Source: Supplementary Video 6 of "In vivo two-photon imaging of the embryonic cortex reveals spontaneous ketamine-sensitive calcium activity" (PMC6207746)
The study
The authors use two-photon microscopy to film the cortex of living E14-E15 mouse embryos still connected to the anaesthetised mother through the umbilical cord. They follow calcium signals and cell movement, and test what anaesthetics do to them.

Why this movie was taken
It is the after-injection half of a pair (Video 5 is the before-injection recording) for testing ketamine, an NMDA receptor blocker, on cell motility. The embryo is at E14, the mother is under isoflurane, and 1 µl of ketamine (50 mg/ml) was injected. Cells are loaded with the calcium dye Fluo-4AM (greyscale, brighter when calcium rises), which also makes cell bodies and processes visible. The mouse line used for this recording is not stated. Single panel, single focal plane. Stacks in the study were filtered and registered, and frames with strong motion artefacts were removed. Imaging was at 1.2 frames per second; each distinct image seems to appear about twice in the file, and no clock is printed. The legend gives a field of view of 512×512 µm and playback at 96 fps.

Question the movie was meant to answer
After ketamine, do the labelled cells move or change shape, and if so how?

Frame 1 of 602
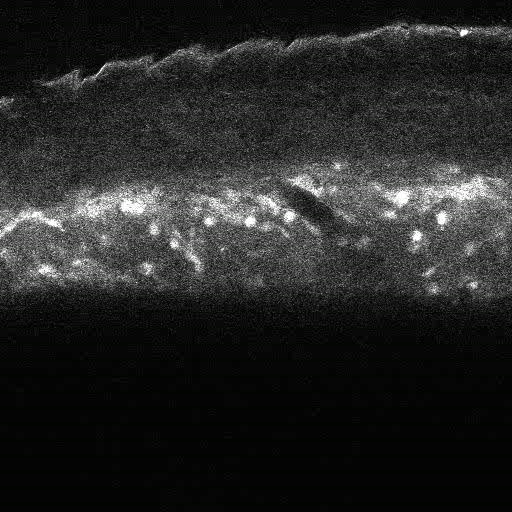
The embryonic cortex at E14 is a tissue under construction: radial glia divide at the ventricle, newborn neurons climb their fibres, and Cajal-Retzius cells and incoming interneurons move tangentially nearer the surface. In other preparations, glutamate acting on NMDA receptors admits calcium that helps drive the cytoskeletal cycles of migration. Ketamine blocks that open channel, so the test is whether cells stall, retract or carry on; isoflurane is already damping excitability, and the placenta still supplies the living embryo.

Here the optical plane cuts obliquely or edge-on through a curved tissue. A thin outer boundary covers a weakly loaded layer about 140 µm deep, probably skin and mesenchyme or meninges, and its scallops may be motion during scanning rather than folds. Beneath it, Fluo-4 fills a band of compact, roughly 10 µm cell bodies and a few elongated cells or processes, whose types the dye cannot identify. A dark oblique channel about 20 µm wide excludes dye and is probably a blood vessel. The bright cells have retained dye, suggesting intact membranes, but one frame cannot separate high calcium from heavy loading, nor show whether any cell is moving. This is the post-ketamine starting arrangement.

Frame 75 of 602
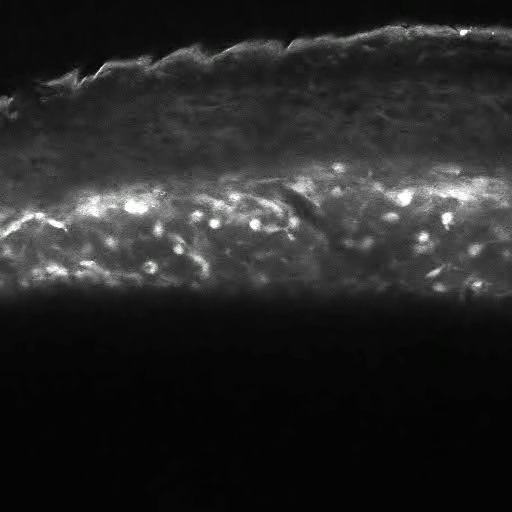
The cortical tissue is shearing tangentially beneath an outer edge that holds its place, and no cell is clearly migrating. The deepest loaded cells shift about 4–6 µm, those just under the overlying layer only about 1–3 µm. Tissue around the dark channel also sinks, by about 4–8 µm, while cells farther away on either side sink 2 µm or less, so the layers are deforming locally and not sliding as a rigid block. If each image is shown twice, this took about 30 s, or hundreds of micrometres per hour, whereas interneurons imaged in living neonatal cortex manage roughly 30–45 µm per hour [PMC3236753]. Settling, swelling or pressure changes after the injection are plausible causes, none of them evidence of an NMDA receptor effect.

The probable vessel narrows gradually to roughly half its width as its superficial wall moves nearer the deeper one. It could be compressed or constricting, but cell outlines and a curved process sharpen beside it and the bright cell on its flank dims, so the plane is probably also moving into different tissue; those processes need not have grown. Cell brightness shows no clear calcium transient. The surface scallops persist in place, which makes real folds likelier than the scan motion I suggested earlier.

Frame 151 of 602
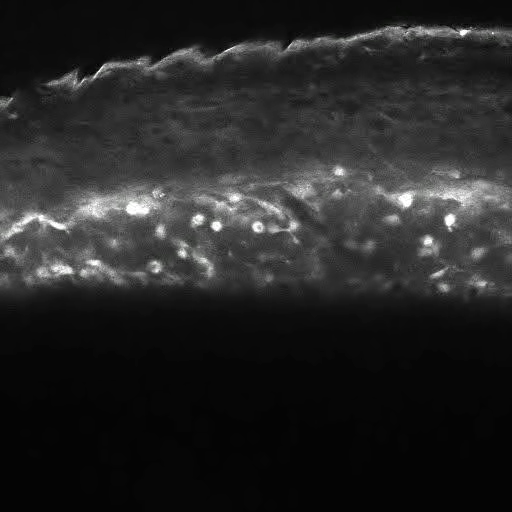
The cortical tissue keeps shearing and is also being compressed in depth. The deepest cells advance about 4–5 µm tangentially with little change in depth, those midway down the band about 2–3 µm, and those just under the overlying layer 1 µm or less while sinking roughly 2–3 µm. Cells near one another largely share these displacements, which build smoothly over about 30 s if each image is shown twice. The local sinking beside the probable vessel has slowed. Passive shear and compression of soft embryonic tissue, perhaps from settling or fluid redistribution after the injection, fits this better than cells each choosing a path.

The cells keep their identities: the compact cell well beyond the vessel retains its short process and the deep elongated cell its spindle shape, with no obvious retraction. Some bodies now show dye-rich rims, probably because the plane crosses them differently, and a dim tapered profile links one rimmed cell to the cell on the vessel's flank. The probable vessel narrows little further, which weakens the case for ongoing constriction. No distinct calcium transient appears. NMDA receptor block could be slowing true migration, but half a minute is too short to reveal that.

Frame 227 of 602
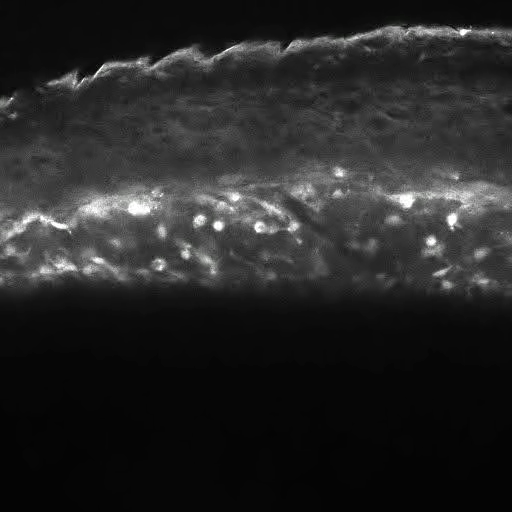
The cortical tissue goes on shearing, with the deepest cells travelling furthest. They advance about 3–4 µm tangentially, cells midway down the band about 2–3 µm, and those beneath the overlying layer 1 µm or less. The sinking of the superficial cells has almost stopped, while several of the deepest cells rise 2–3 µm, so the band is still being slightly compressed. A depth-graded displacement shared by neighbours of different shapes points to passive deformation of soft tissue, perhaps relaxation after the injection, rather than migration.

No cell clearly rounds up or withdraws a process. The dim tapered profile still links the rimmed cell to the brighter one on the vessel's flank, and the two bodies come only 1–2 µm closer, so this is no newly made contact; the profile may be a separate process lying between them. The short process of the compact cell well beyond the vessel now looks forked. It could be branching, but a plane drifting across a process that was already there is at least as likely. The vessel's width holds nearly steady, further weakening the case for constriction. Any effect of ketamine on motility remains hidden beneath this bulk movement.

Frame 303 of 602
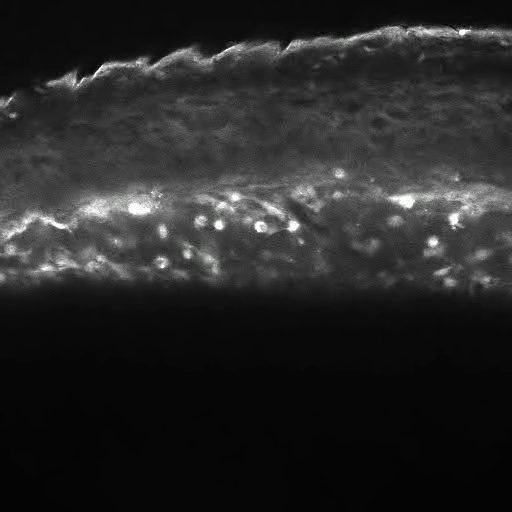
The cortical tissue keeps creeping but more slowly, as expected if strained, soft tissue is relaxing. The deepest cells now advance only about 2 µm tangentially, mid-depth cells about 1–2 µm, and those under the overlying layer hardly at all. The deepest cells also rise about 2 µm, so the compression in depth continues. Each cell's shift still follows its depth rather than its shape, so none can be called a migrator.

The tissue is probably also passing through the optical plane. The probable vessel stays narrow, a long deep profile on its near side broadens while the spindle-shaped cell on the far side keeps its form, and dark gaps sharpen in the overlying layer. That layer is therefore not as still as I described; its edge merely holds position. Such changes of outline need not mean cells rounding up under ketamine.

The cell beside the vessel, which dimmed earlier, regains its brightness and looks fuller, while the link to the rimmed cell thins. A slow calcium rise is possible, but its changing outline and the return to its starting brightness make better centring in the plane likelier. Nothing here isolates an NMDA receptor effect.

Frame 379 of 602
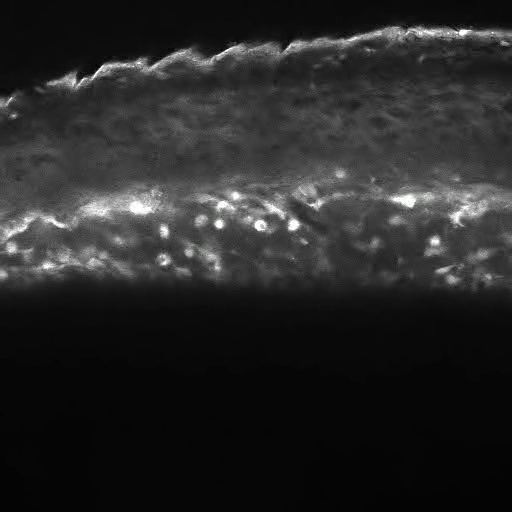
The tissue's tangential shear stays slow, as expected if strained embryonic tissue is relaxing. The deepest cells advance only about 2 µm while rising 2–3 µm, and most cells nearer the surface move 1 µm or less, or up to 2 µm on the far side of the probable vessel.

Even with this little sliding, outlines keep changing. The compact cell far beyond the vessel shrinks into a branched profile with short legs and a ragged band that meets the tissue above it. One of those legs was there from the start and had already forked earlier, so this is not a burst of outgrowth within about 30 s; the body fades out as its branches come into view, which suits a plane sliding from the soma onto its processes. True reshaping cannot be excluded. A forked process also sharpens at the vessel's superficial end.

The link between the rimmed cell and the cell on the vessel's flank is nearly gone. With both bodies staying in place, that argues further against a stable contact, although slight retraction remains possible. Several cells show dye-rich rims around dimmer centres, perhaps nuclei, with no clear calcium transient. No cell demonstrably migrates, but this brief interval cannot attribute that to ketamine.

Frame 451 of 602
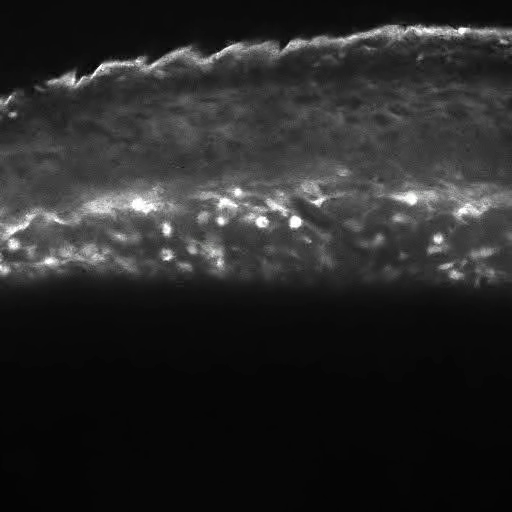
The deep tissue now rises toward the surface faster than before while still creeping sideways. The deepest cells climb about 4–5 µm and advance about 2–3 µm, and those under the overlying layer rise about 2–3 µm. The two movements differ in timing: the deep cells climb through most of the interval, whereas the superficial cells lift only in its second half, when the outer edge lifts by about 1–2 µm too. A slow squeeze of the deep band, perhaps from swelling or pressure below, therefore seems to be overlaid by a small shift of the whole head, perhaps a postural or maternal movement. Cells of different shape share this movement, so it is not migration.

The probable vessel widens again, from about 9 to 13 µm in its deeper part, and stands out along more of its length, which makes lasting constriction unlikely; drift through the plane would explain both the narrowing and the return, although refilling is possible. The branched profile beyond the vessel flattens into a ragged, elongated patch. A rimmed cell near the vessel fills in, probably because the plane leaves its dim centre, though a calcium rise cannot be excluded. None of these changes can be assigned to ketamine.

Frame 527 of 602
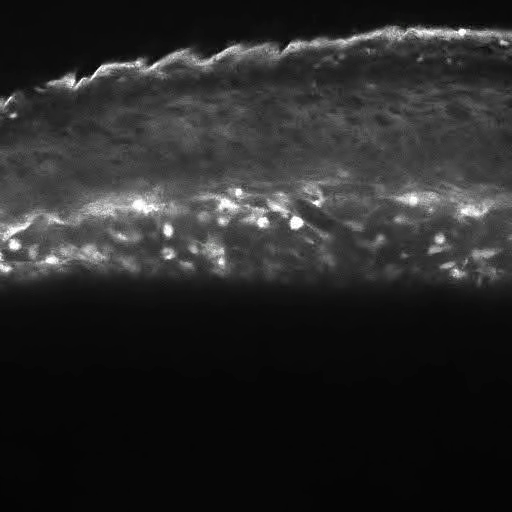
The brief lift of the whole head subsides: the outer edge and the cells under the overlying layer settle back roughly 1 µm. The deepest cells do not follow. They pause and then rise another 1–2 µm, so the cellular band is squeezed slightly further between its superficial and deep cells. The band as a whole creeps sideways only about 1–2 µm, with little difference between depths. The part shared with the outer edge looks like a passing pressure or postural change in the embryo or mother, while the slow deep rise leaves gradual swelling or pressure from below possible.

Cells keep their neighbours and none breaks away. Several outlines still change: the compact cell just beyond the probable vessel dims and shrinks within a tapered profile, while the cell beside the vessel stays full and bright. Opposite changes alongside shifting outlines fit continued drift through the plane, though a falling calcium level in the first cell is possible. The vessel stays open and can be followed deeper, further weakening lasting constriction. With bulk movement this small, a migrating cell's half-minute step would still be under 1 µm, so this calm cannot be credited to ketamine.

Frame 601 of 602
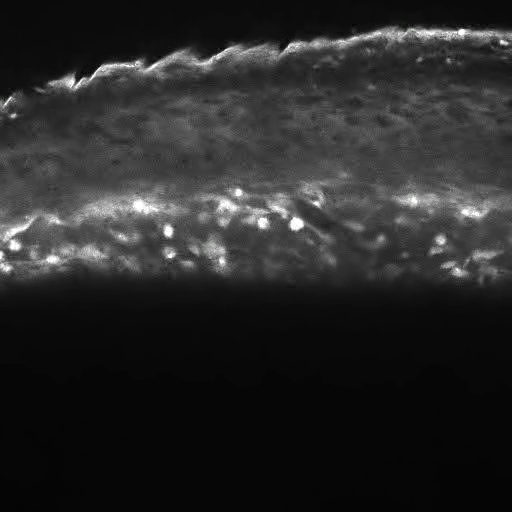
The cortical tissue has almost come to rest: loaded cells at every depth shift tangentially only about 1 µm or less. Cells just under the overlying layer settle up to 1 µm more and have now lost most of their brief rise, whereas the deepest cells keep theirs and gain about another 1 µm. The tangential shear has not reversed. That mixture suits soft tissue that has mostly relaxed into a new, slightly compressed shape.

A little drift through the plane probably continues. The compact cell just beyond the probable vessel blurs into its tapered profile, while elongated processes stand out along the vessel's flank and just beyond it. A falling calcium level could dim that one cell, but its neighbours show no shared change or clear transient. Most bright cells still hold their dye, so there is no sign of widespread membrane failure.

No cell has separated from its neighbours or clearly withdrawn a process. If each image is shown twice, the recording lasts about four minutes, in which a typical migrating neuron would cover only a few micrometres, less than the bulk movement here. Ketamine's effect on motility therefore stays unresolved without the before-injection comparison.

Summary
The E14 cortex is soft, growing tissue in which migrating neurons use calcium signals, partly through NMDA receptors, to drive cytoskeletal movement. Here the tissue itself dominates the motion. If each image is shown twice, the recording lasts about four minutes, or longer given the removed frames. Over the first two minutes (frames 1–303) the loaded band shears beneath an outer edge that holds its place, fastest at the start, while tissue around the probable vessel sinks up to 8 µm or more and then stops. Near three minutes (frames 379–451) the deep tissue rises faster and, toward the end, the whole head including its edge lifts 1–2 µm; the edge and superficial cells settle back, the deep cells do not. By frame 601, about 250 s, the band is nearly still. In total, the deepest cells travel roughly 20–24 µm tangentially, mid-depth cells mostly 8–19 µm and superficial cells 5–8 µm. This fits relaxation plus a brief pressure or postural shift. Cells keep their neighbours while drift through the plane probably alters their outlines. No clear calcium transient appears. The noisy first frame followed by smooth ones suggests temporal filtering, which blunts brief transients, but the paper's E15 baseline (Video 2) starts the same way and still shows cells flashing.

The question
Partly. After ketamine the labelled cells do move, but largely together and in proportion to depth, as carried tissue would; comparing frames 1, 151, 303, 451 and 601 shows this. No cell clearly overtakes its neighbours, extends a leading process or retracts one. Apparent shape changes, such as the thinning link between the rimmed cell and the one on the vessel's flank (frames 227–379) and the compact cell that becomes a branched, then ragged patch (frames 189–451), are better explained by drift through the single plane, though not proven to be. The before-injection half (Video 5) shows a similar view with far less bulk movement, about 2–3 µm over the same number of frames, so the large shear belongs to this half. Once it fades, cells shift relative to a smooth tissue movement by about 0.5–0.7 µm per 72 frames, against 0.4–0.8 µm before injection. By this measure a loss of cell movement is not apparent. The authors' legend calls this movie a ceasing of motility; that is not answered here, because four minutes allows only 2–3 µm of typical migration (interneurons in neonatal cortex move 30–45 µm per hour [PMC3236753]) and no saline motility control is supplied. The same imaging approach loaded mostly young Tuj1-positive cortical-plate neurons [PMC4701926], but individual cell types here are unknown.

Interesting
First, the cell band shortens by about a fifth between superficial and deep cells on both sides of the vessel (frames 1–601). Injected fluid, uterine or maternal pressure, tilt, or image registration could contribute; I am fairly sure of the relative displacement, not its cause. Saline injection, volume stacks, unregistered data and maternal physiological recording would separate these.

Second, the cell beside the probable vessel starts bright, dims by frame 151, recovers by 303 and stays bright, near the display's ceiling. A mid-depth cell farther away dims and recovers similarly but later, while others fade steadily. A slow calcium change in a neuron, perivascular cell or macrophage is possible, but cells leaving and re-entering the plane is likelier; confidence is moderate. Ratiometric calcium imaging with lineage and vessel markers would test it.

Third, the probable vessel's deeper part narrows from about 16 to 8 µm by frame 303 and widens to about 14 µm by frame 527. Its walls converge as the surrounding tissue sinks, so brief compression that could alter fetal blood supply is possible, but drift across an oblique tube fits too; confidence is low. A plasma dye with volume imaging and blood-flow line scans would decide.

